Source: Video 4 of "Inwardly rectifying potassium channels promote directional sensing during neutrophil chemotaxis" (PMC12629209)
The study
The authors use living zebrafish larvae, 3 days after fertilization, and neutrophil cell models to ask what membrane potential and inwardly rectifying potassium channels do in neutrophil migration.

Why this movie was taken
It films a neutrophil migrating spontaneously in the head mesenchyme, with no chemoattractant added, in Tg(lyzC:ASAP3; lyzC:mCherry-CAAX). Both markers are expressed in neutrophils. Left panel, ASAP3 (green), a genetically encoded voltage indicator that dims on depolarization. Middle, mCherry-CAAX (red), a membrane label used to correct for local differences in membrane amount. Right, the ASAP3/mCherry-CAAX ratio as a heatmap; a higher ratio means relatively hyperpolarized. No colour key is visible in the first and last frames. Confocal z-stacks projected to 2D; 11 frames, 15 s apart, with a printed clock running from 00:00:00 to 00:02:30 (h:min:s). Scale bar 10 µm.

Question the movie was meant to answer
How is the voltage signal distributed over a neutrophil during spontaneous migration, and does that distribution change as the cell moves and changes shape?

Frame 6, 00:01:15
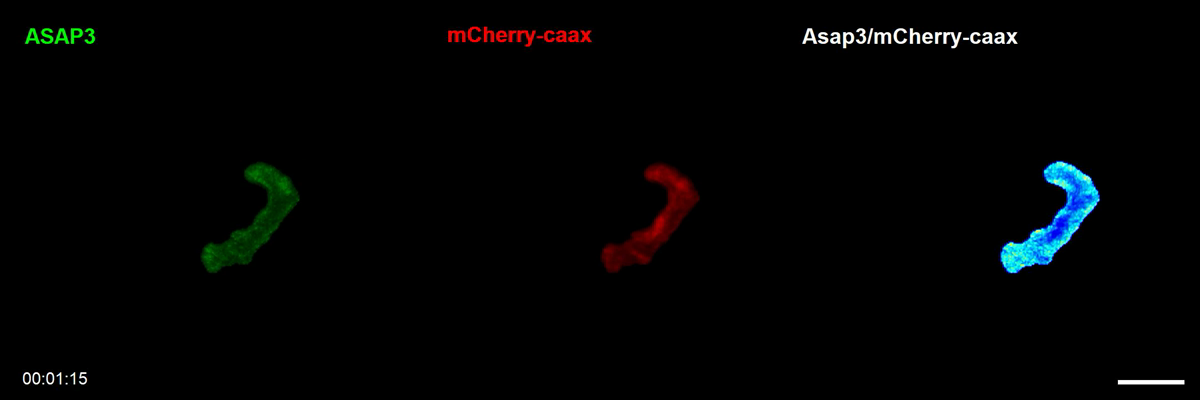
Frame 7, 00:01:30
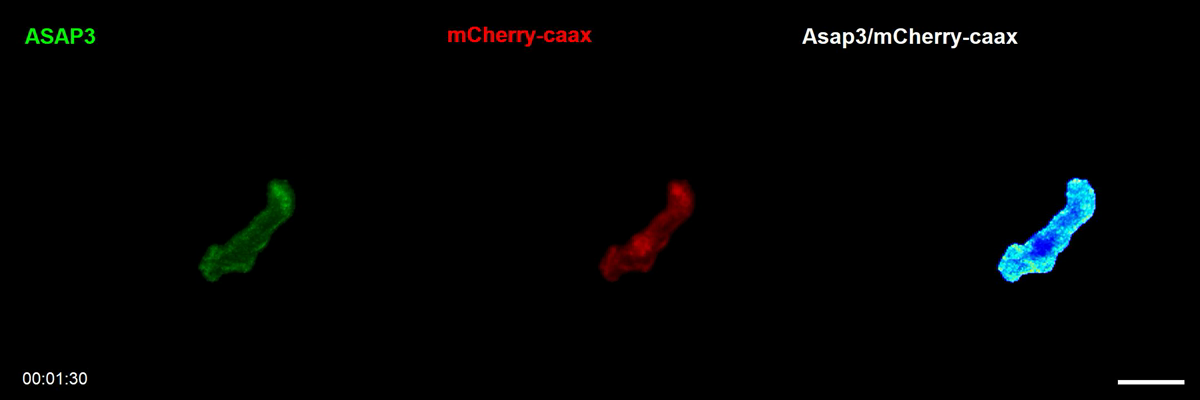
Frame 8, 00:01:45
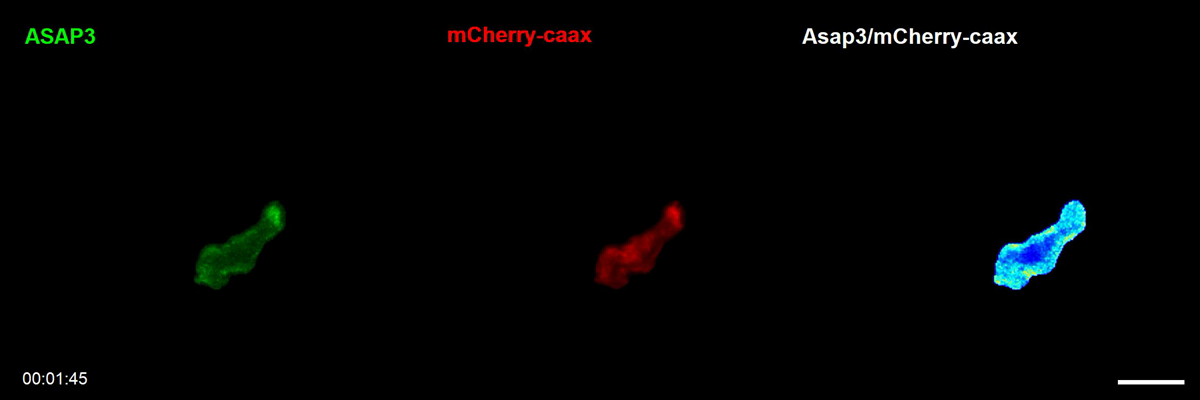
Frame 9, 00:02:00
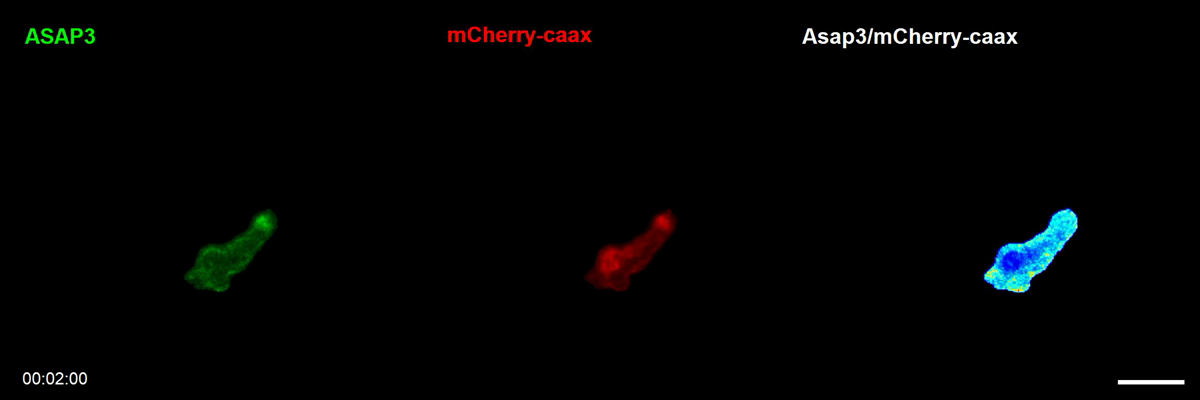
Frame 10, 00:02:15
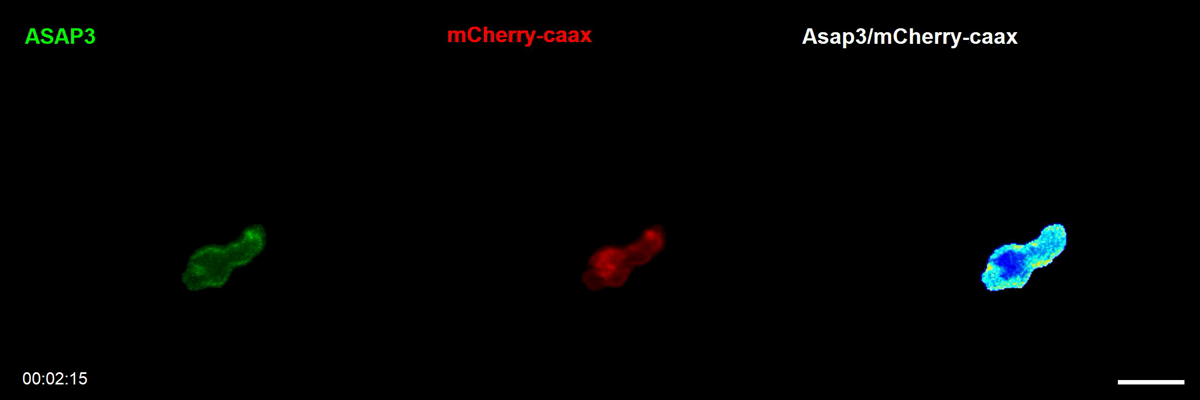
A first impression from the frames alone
A compact compartment rich in mCherry-CAAX and poor in ASAP3 travels as a unit and dominates the voltage map. Seen: the strongest ratio low condenses with a bright mCherry-CAAX patch, moves forward with it, becomes a round spot about 3 µm wide at 00:02:00, and then broadens and elongates with it. ASAP3 is only mildly dim there, whereas mCherry-CAAX is clearly raised. The tail is bright for both markers and has no such low. Established: CAAX-tagged proteins can label internal membranes as well as the plasma membrane. Inference: Golgi or endosomal membrane could create an apparently depolarized front half simply by moving forward, so the membrane correction may itself introduce the gradient.

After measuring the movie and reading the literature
Red marker patch looks like a voltage dip
In one crawling zebrafish neutrophil, a patch about 3-4 micrometres wide, rich in the red membrane marker but with no matching rise in the green voltage sensor, travels with the cell body and makes the ratio map look depolarised there; uneven marker placement is the likelier cause, but this was not tested directly.

The tests that would settle the cause (organelle marker, single optical sections, voltage-insensitive ASAP3) cannot be run on these files. What follows is one cell, seen in projection.

The observation holds in 6 of 6 frames. As the branched neutrophil becomes a single elongated cell, a compact patch of strong mCherry-CAAX sits in its body, with the lowest ASAP3/mCherry ratio on or beside it. Patch mCherry is 1.9-2.35 times the dimmer non-tail interior; ASAP3 is 1.02-1.13 times. ASAP3 is flat, so the low comes from the denominator. The patch travels about 9.4 µm against 8 µm for the cell centroid, moving from 0.43 to 0.69 along the tail-front axis and then back to 0.59. It is about 3 µm across at 00:02:00. It was already present in frames 2-5.

The tail is a control inside the same cell: in 5 of 6 frames it is bright in both colours and its ratio is not low. In frames 7-11 the front half reads 0.69-0.88 of the rear half. Masking the patch brings this to 0.91-1.13, which same-area random masks match in at most 5% of draws. The rim alone, measured without that mask, is 0.92-1.08. So here the apparently depolarised front half is largely the patch. Frame 6 shows no such front low. Part of the mask effect is built in, because the patch is chosen from the denominator, and the rim beside it is slightly low (0.87-0.95), so a small real change remains possible.

The wider claim weakens in Video 3, the only other movie with this marker pair and separate channels. Its patch lowers the ratio to 0.68-0.79 of its surroundings in 15 of 15 frames, but ASAP3 rises there too (1.44-2.05 times), and masking it does no more than random masks. The patch therefore does not explain the paper's chemotaxis gradient. Video 6 looks similar but carries CoChR-mCherry.

Seen: the red/green mismatch and its movement. Untested: that it is Golgi or endosome, and that voltage plays no part. A local depolarisation hidden by stacked membrane would need ASAP3 to dim by about half in a spot about 4 µm wide; unlikely, not excluded. Soluble mCherry in a thick body is also open.

The paper shows the patch in Fig. S2B without comment, and Fig. S2C shows a similar dip with Kir7.1-GFP as numerator. A reviewer questioned interior line scans. Kim 2022 reported a related red-over-green mismatch with ASAP3 fusions. This is a new case of a known imaging problem.

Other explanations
(1) Soluble or cleaved mCherry filling a thick cell body: about 0.13. For: ratio falls with depth (r -0.39 to -0.77, frames 6-11). Against: compact, and 5.4 µm from the thickest point in frame 6. Not excluded.

(2) Real local depolarisation, alone or with stacked membrane (red up from more membrane, green held flat by dimming): about 0.12. For: it predicts flat green over raised red. Against: it needs ASAP3 dimming of about half, similar to the 46-48% reported for ASAP3-R3 at the peak of a cardiomyocyte action potential, confined to about 4 µm, while the rim is near normal. No voltage control exists here, so not excluded.

(3) Membrane stacking or thickness alone: below 0.04. Both markers should rise, as in the tail.

(4) Background, edge division or misregistration: below 0.03 as the cause. The patch survives offsets and panels are registered. Rim values may still be affected.

(5) ASAP3 present in the organelle but quenched in acidic lumen: a sub-form of the best explanation, proposed by Kim 2022 for fusions; not separable here.

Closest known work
Nearest, PMC8901740 (Kim 2022, opened): ASAP3-RFP fusions form accumulations in neurons, more visible in red than green, so the red channel cannot correct motion. Same: voltage-independent red/green mismatch inside a cell. Left as new: separate ASAP3 and mCherry-CAAX, a migrating neutrophil in vivo, and a measured patch that moves with the cell body and lowers the front-half ratio (one cell).

PMC12629209 (source, opened): same data, patch not described.

PMC7893820 (opened): NRAS trafficking through ER/Golgi; cites Choy 1999, 'the caax motif targets proteins to the er and golgi' (not opened). Differs: cultured cells, no ratio imaging.

PMC8418531 (opened): false ratio gradients at cell edges from noise and background. Differs: edge mechanism.

PMC4197085 (opened, a check, only reference-list hits): abstract reports MTOC repositioning in migrating leukocytes. A lead only.

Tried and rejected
Thickness alone: rejected (tail raises both). Offset as cause: rejected. Patch explains the published chemotaxis gradient: not supported; masking is no better than random in Video 3. Real ASAP3 deficit in the patch: not supported; ASAP3 is flat here and raised in Video 3. First appearance at frame 6: rejected. Video 6 as a repeat: withdrawn, different red protein (Fig. 4B); also up to 4.7% saturated red pixels and noisy green. Video 5: ratio only; its Q153H cell has a bright, not dark, interior patch in frames 1-5, which goes against a universal interior low.

